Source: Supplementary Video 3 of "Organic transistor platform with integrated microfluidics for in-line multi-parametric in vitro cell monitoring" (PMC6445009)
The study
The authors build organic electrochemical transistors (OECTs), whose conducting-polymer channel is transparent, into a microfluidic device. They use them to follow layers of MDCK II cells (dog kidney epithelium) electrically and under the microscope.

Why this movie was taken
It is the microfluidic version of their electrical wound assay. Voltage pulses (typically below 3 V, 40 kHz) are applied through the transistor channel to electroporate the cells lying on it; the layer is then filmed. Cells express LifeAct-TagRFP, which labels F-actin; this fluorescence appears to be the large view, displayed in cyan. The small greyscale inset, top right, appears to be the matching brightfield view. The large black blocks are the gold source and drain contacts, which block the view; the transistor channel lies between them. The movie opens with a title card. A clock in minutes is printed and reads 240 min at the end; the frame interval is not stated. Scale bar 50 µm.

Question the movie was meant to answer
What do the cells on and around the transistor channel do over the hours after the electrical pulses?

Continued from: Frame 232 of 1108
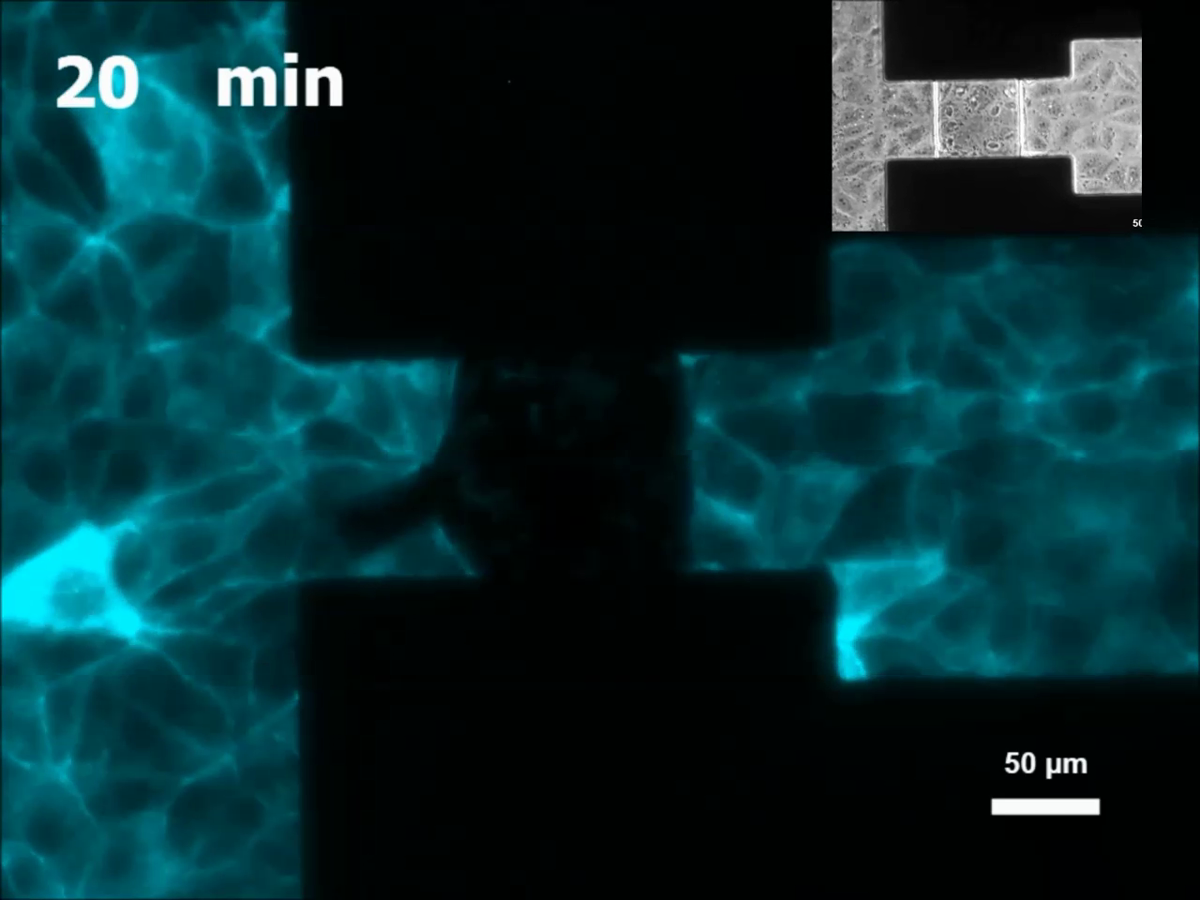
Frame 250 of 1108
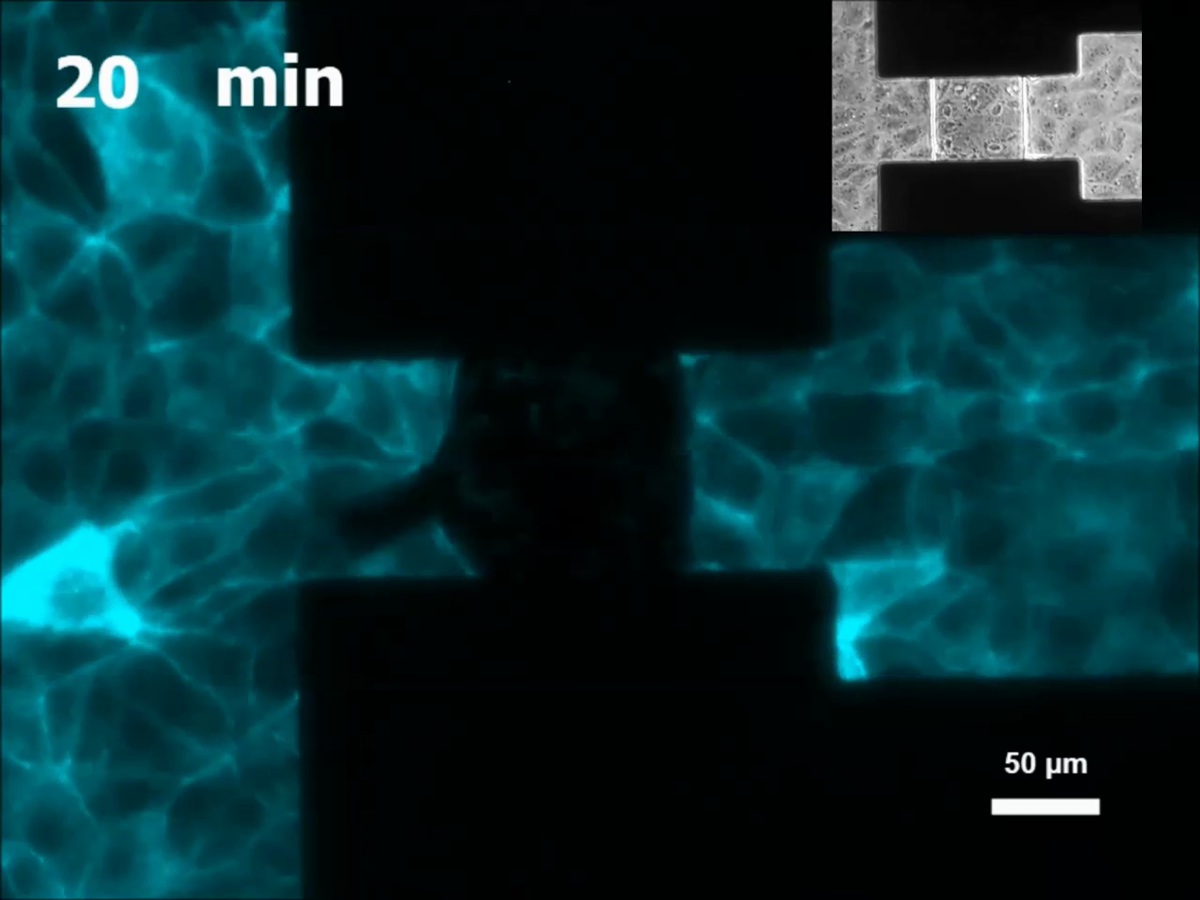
The epithelium shows no new biological change here. The clock stays at 20 min and the LifeAct-TagRFP image is held, so the unchanged fronts do not mean that the neighbours have paused or met resistance. The case for crawling still rests on the uneven extension seen up to 20 min.

The brightfield view is only being enlarged, so its shift does not represent cell spreading. It again shows compact, ring-like bodies on the channel, next to a sheet of flattened neighbours, consistent with attached remains of dead cells. This view carried its own matching clock at earlier steps, before the enlargement cropped it out, so it is probably a second time series and the bodies do persist in place. The absence of F-actin outlines over most of the channel is independent evidence that its original cells have not recovered.

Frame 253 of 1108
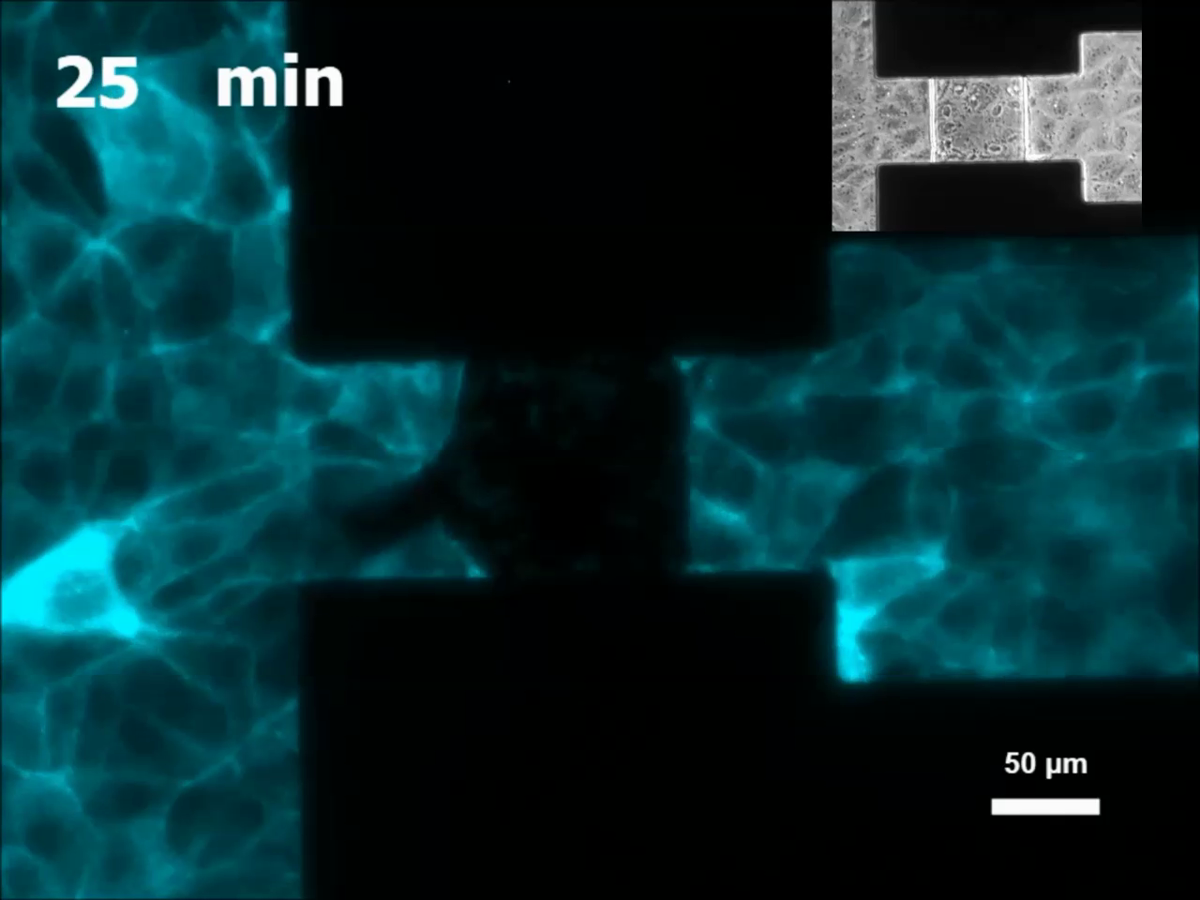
The neighbours keep crawling onto the channel, and the dead layer begins to yield in front of them. The corner cell beside the gap still leads, stretching its tip another 5 to 6 µm along the contact edge, while the front across the gap gains about 2 to 3 µm. On the opposite margin, the advance is about 1 to 3 µm beside the contacts and barely measurable elsewhere.

In brightfield, fine wrinkles now appear among the dead remains along the lower contact, and dark streaks lie just ahead of the front across the gap. The dead layer is therefore probably being pushed or lifted by cells advancing from those edges. Along the lower contact no clear LifeAct-TagRFP front accompanies the wrinkles, only very faint patches, so cells hidden over the gold could be starting to press in there.

The leading tip slows slightly after its faster step up to 20 min. Lamellipodia commonly protrude and stall in cycles, and dead cell remains may also obstruct them, but one interval cannot separate these. Concentrated LifeAct-TagRFP at the leading tip fits F-actin gathering there, although cell thickness could contribute. Junctions behind both fronts largely hold their places. The gap stays open without a continuous cable around the wound, and the dead patch regains no F-actin outlines.

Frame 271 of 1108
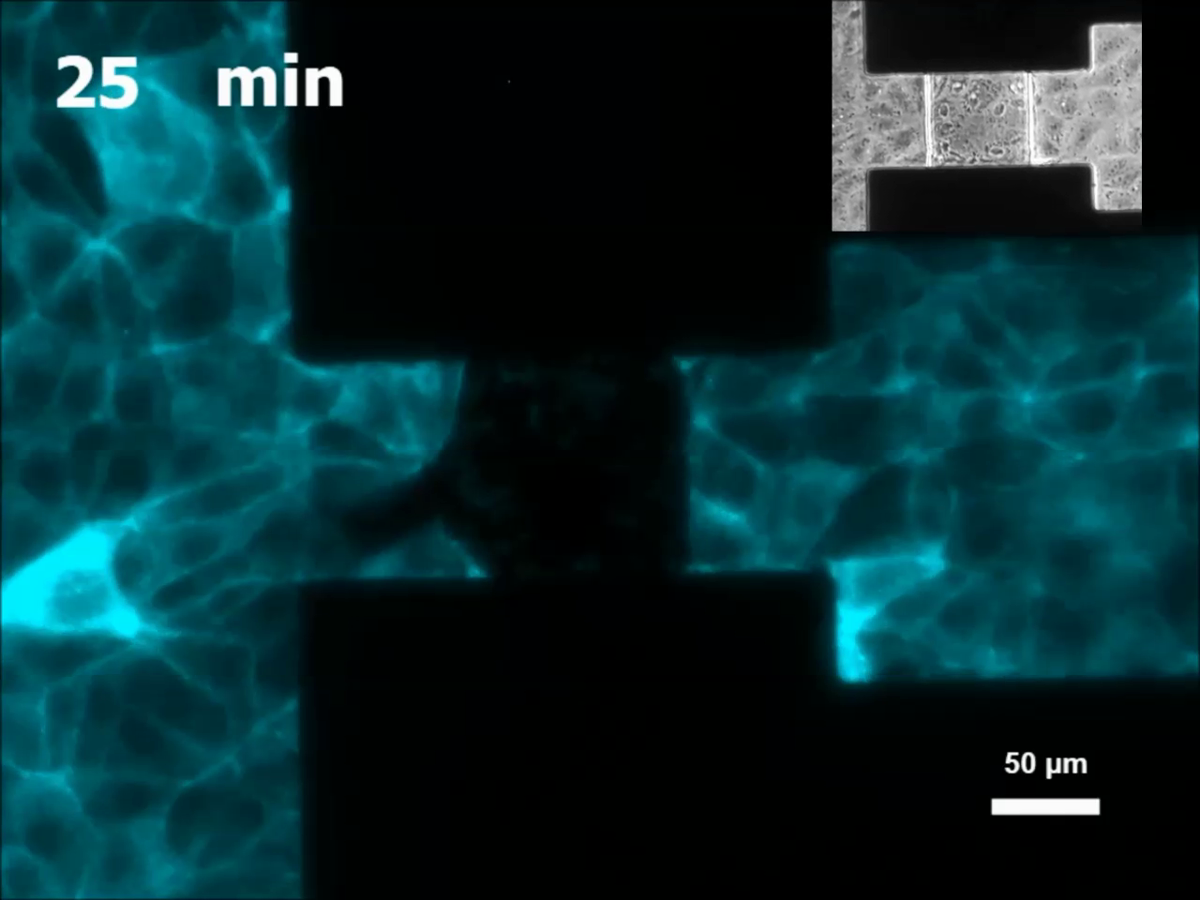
The epithelium shows no new biological change here. The clock stays at 25 min and the LifeAct-TagRFP image is held, so the unchanged fronts add nothing to the slowing seen between 20 and 25 min and do not show that the leading cells have stalled. The brightfield view is only being enlarged, so the cells in it are not spreading.

Whether the slowdown is one phase of a protrude-and-stall cycle or lasting obstruction by dead cell remains is therefore still open. Renewed extension at the next clock step would favour cycling, whereas continued slowing where compact bodies lie ahead would favour obstruction. The gap beside the leading corner cell is also worth following: it could close if the cells flanking it converge, or persist if a non-expressing cell fills it.

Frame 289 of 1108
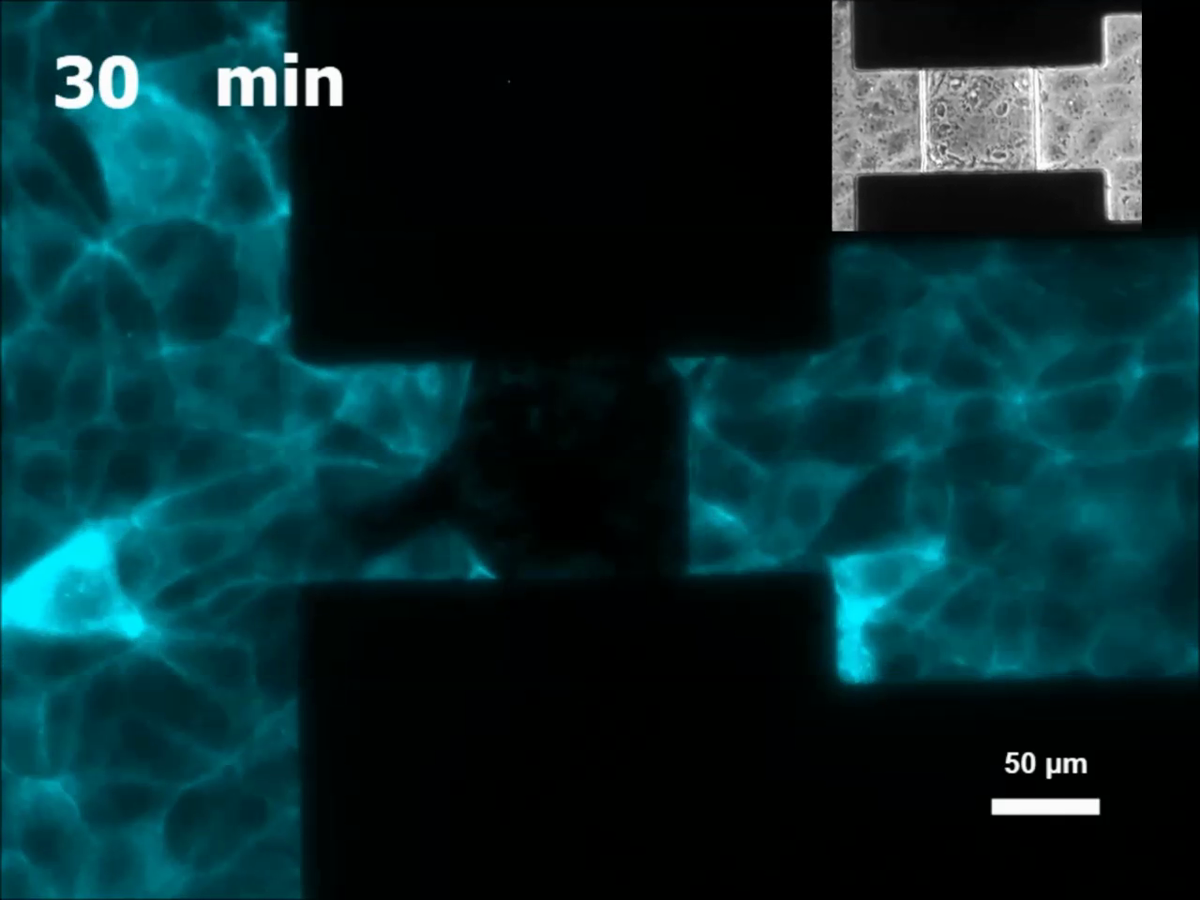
The neighbours keep extending onto the channel, though the leading tip slows again. Between 25 and 30 min, the corner cell beside the gap adds about 4 µm along the contact, and the front across the gap gains about 3 µm. The opposite margin moves little, about 1 µm over its middle. At 0.6 to 0.8 µm/min the leading fronts still outpace a published MDCK sheet edge, about 0.2 µm/min (PMC4831833), so local protrusion remains the better reading than sheet drift.

The dead layer is visibly deforming. In brightfield, the wrinkles along the lower contact become clear folds, while the compact bodies farther from the edges keep their places. The layer is thus crumpling where living cells or their hidden neighbours press on it, rather than moving as a whole, and obstruction by cell remains is still possible because the fronts slow without stopping.

LifeAct-TagRFP remains concentrated at the corner cell's tip and along part of the rounded front across the gap. That thin line could be a local actomyosin arc or cortex seen edge-on, and it does not encircle the wound. The gap remains open, and most of the dead patch still lacks F-actin outlines.

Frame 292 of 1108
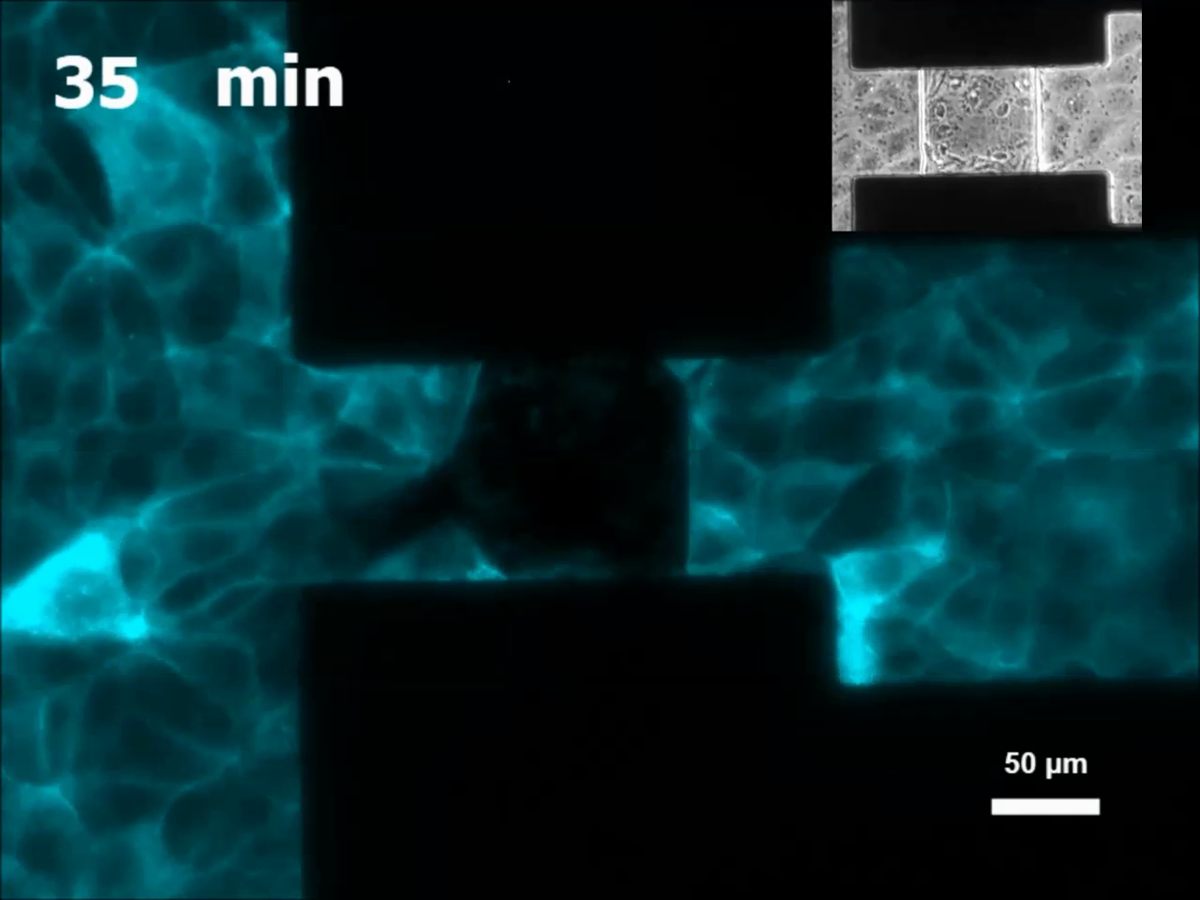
The neighbours keep closing on the dead patch, and cells may now be entering it from over a gold contact. A faint LifeAct-TagRFP strip runs some 40 to 50 µm along the contact edge ahead of the corner cell. It was barely detectable at 30 min and is now more distinct. The corner cell's tip has been gaining only about 4 to 7 µm per step, so it is unlikely to have spread that far by itself. In brightfield, the folds of the dead layer along the same contact grow taller, and one compact body beside the edge is now caught up in them. Folding and new F-actin signal at the same edge together favour surviving cells over the gold extending thin lamellae across it and pressing under or against the remains, although a focus change, visible in the hazier sheet farther back, could also brighten remnants there.

The front across the gap gains about 2 to 3 µm, and the pointed cell on the opposite margin about 1 to 3 µm. The middle of that margin hardly moves. This continued advance weakens the idea of lasting obstruction for the leading cells, but not for the stalled margin. The gap remains open.

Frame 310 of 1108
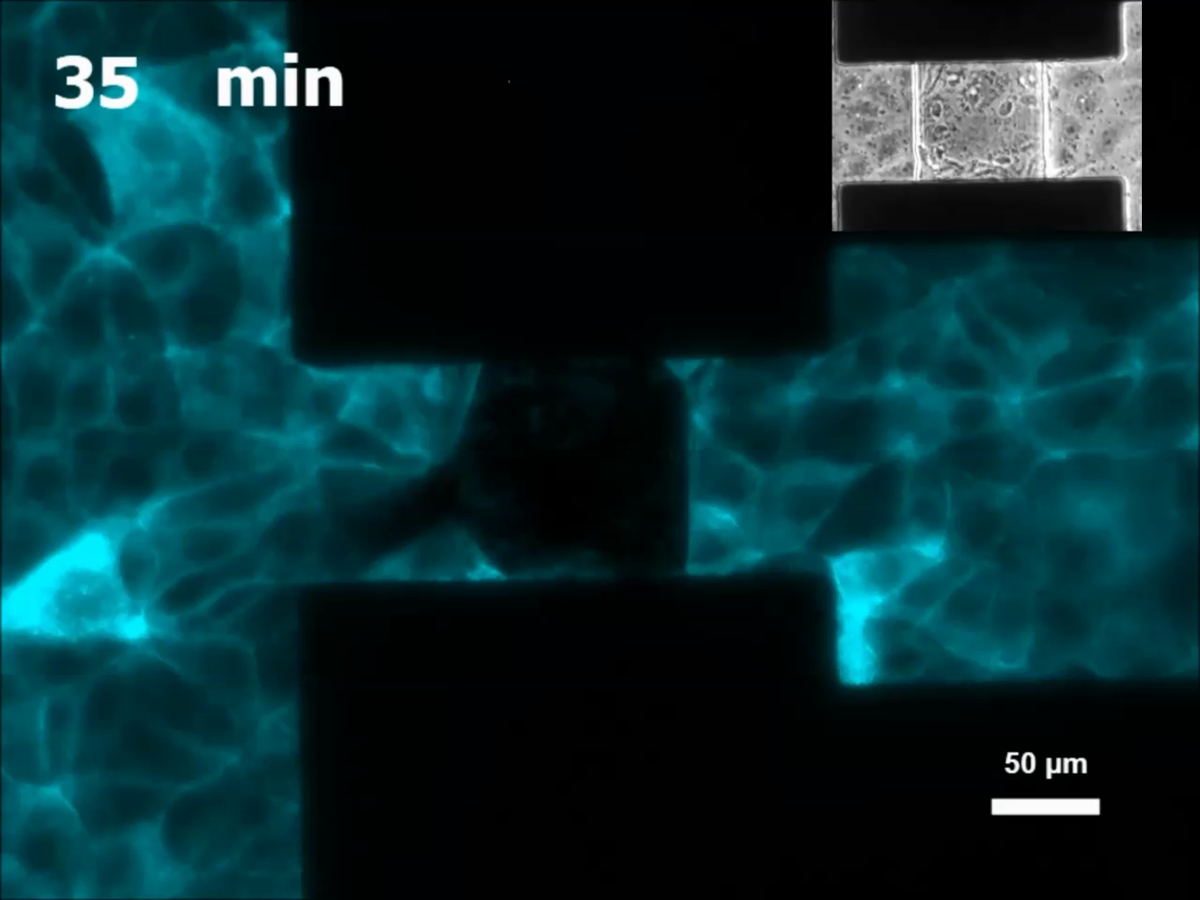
The epithelium shows no new biological change here. The clock stays at 35 min and the LifeAct-TagRFP image is held, so the unchanged fronts do not mean that the neighbours have stalled. The brightfield view is only being enlarged, so the dead patch is not expanding in it.

The dead patch is not wholly without signal: very faint, patchy, partly ring-like fluorescence lies near the contact opposite the leading corner cell. It is far weaker than the neighbours' cortex and forms no continuous junctional network, so it probably comes from reporter or autofluorescence left in dead cell remains rather than from recovering cells.

The origin of the faint strip along the other contact is still open. If it widens onto the channel at later clock steps, cells entering from over the gold become more likely. If it fades or stays fixed while the corner cell's tip advances along it, remnants or focus would explain it better.

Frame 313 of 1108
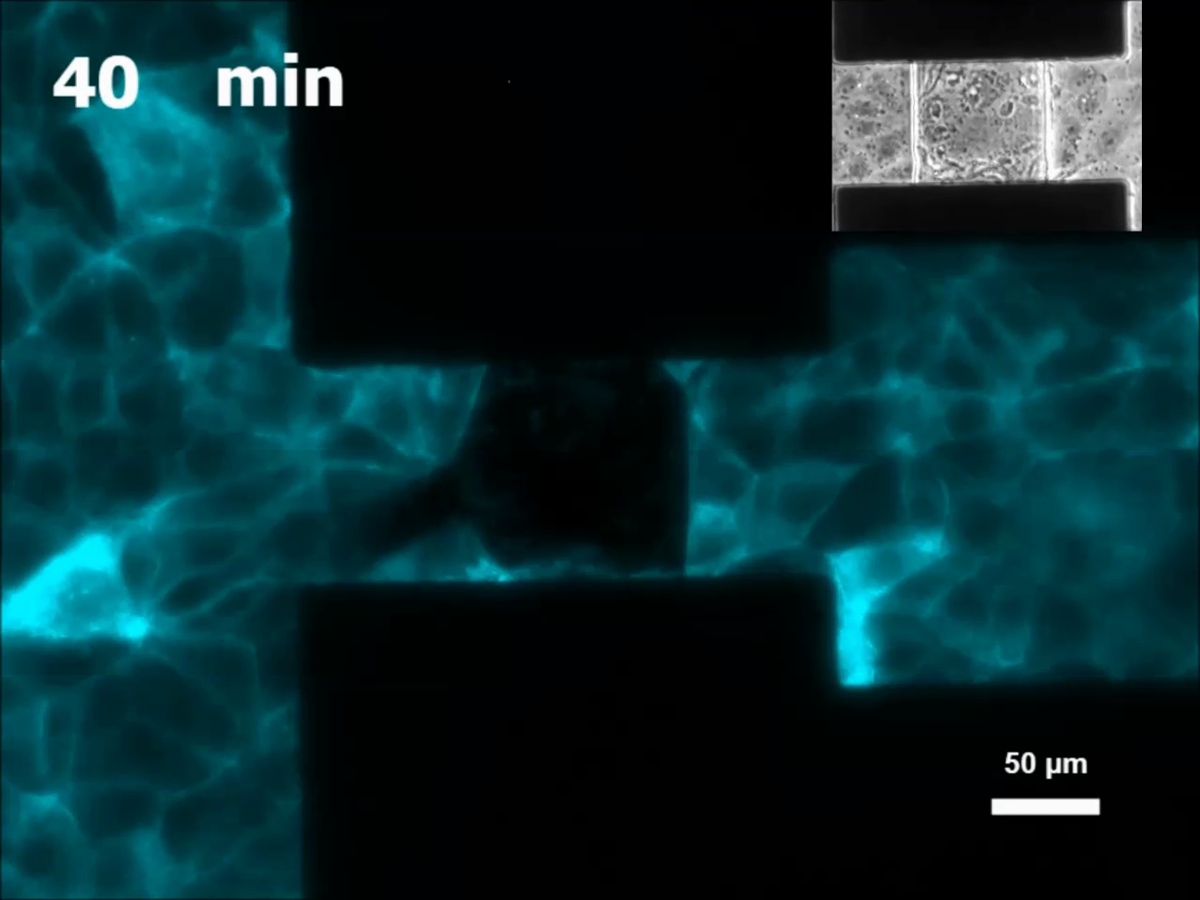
Surviving cells hidden over the gold are now more likely to be joining the repair. The LifeAct-TagRFP strip along the contact edge brightens between 35 and 40 min. It also reaches about 4 µm farther onto the channel with an irregular border, the widening that would favour cells entering from over the contact. Remnants in a fixed position should not spread inward, although focus could still exaggerate the change. In brightfield, the folds of the dead layer at that edge shift inward over the same step, which focus alone would not produce. The irregular border suits thin, uneven lamellae, but no cell outlines are resolved in the strip.

The corner cell's tip now merges with the strip, so its own advance can no longer be followed. The front across the gap gains about 3 to 4 µm near the upper contact, the pointed cell on the opposite margin about 1 to 3 µm, and the middle of that margin hardly moves. The front across the gap keeps its slanted edge with a thin F-actin line, so local tension there remains possible alongside crawling. The gap remains open, and most of the dead patch still lacks F-actin outlines.

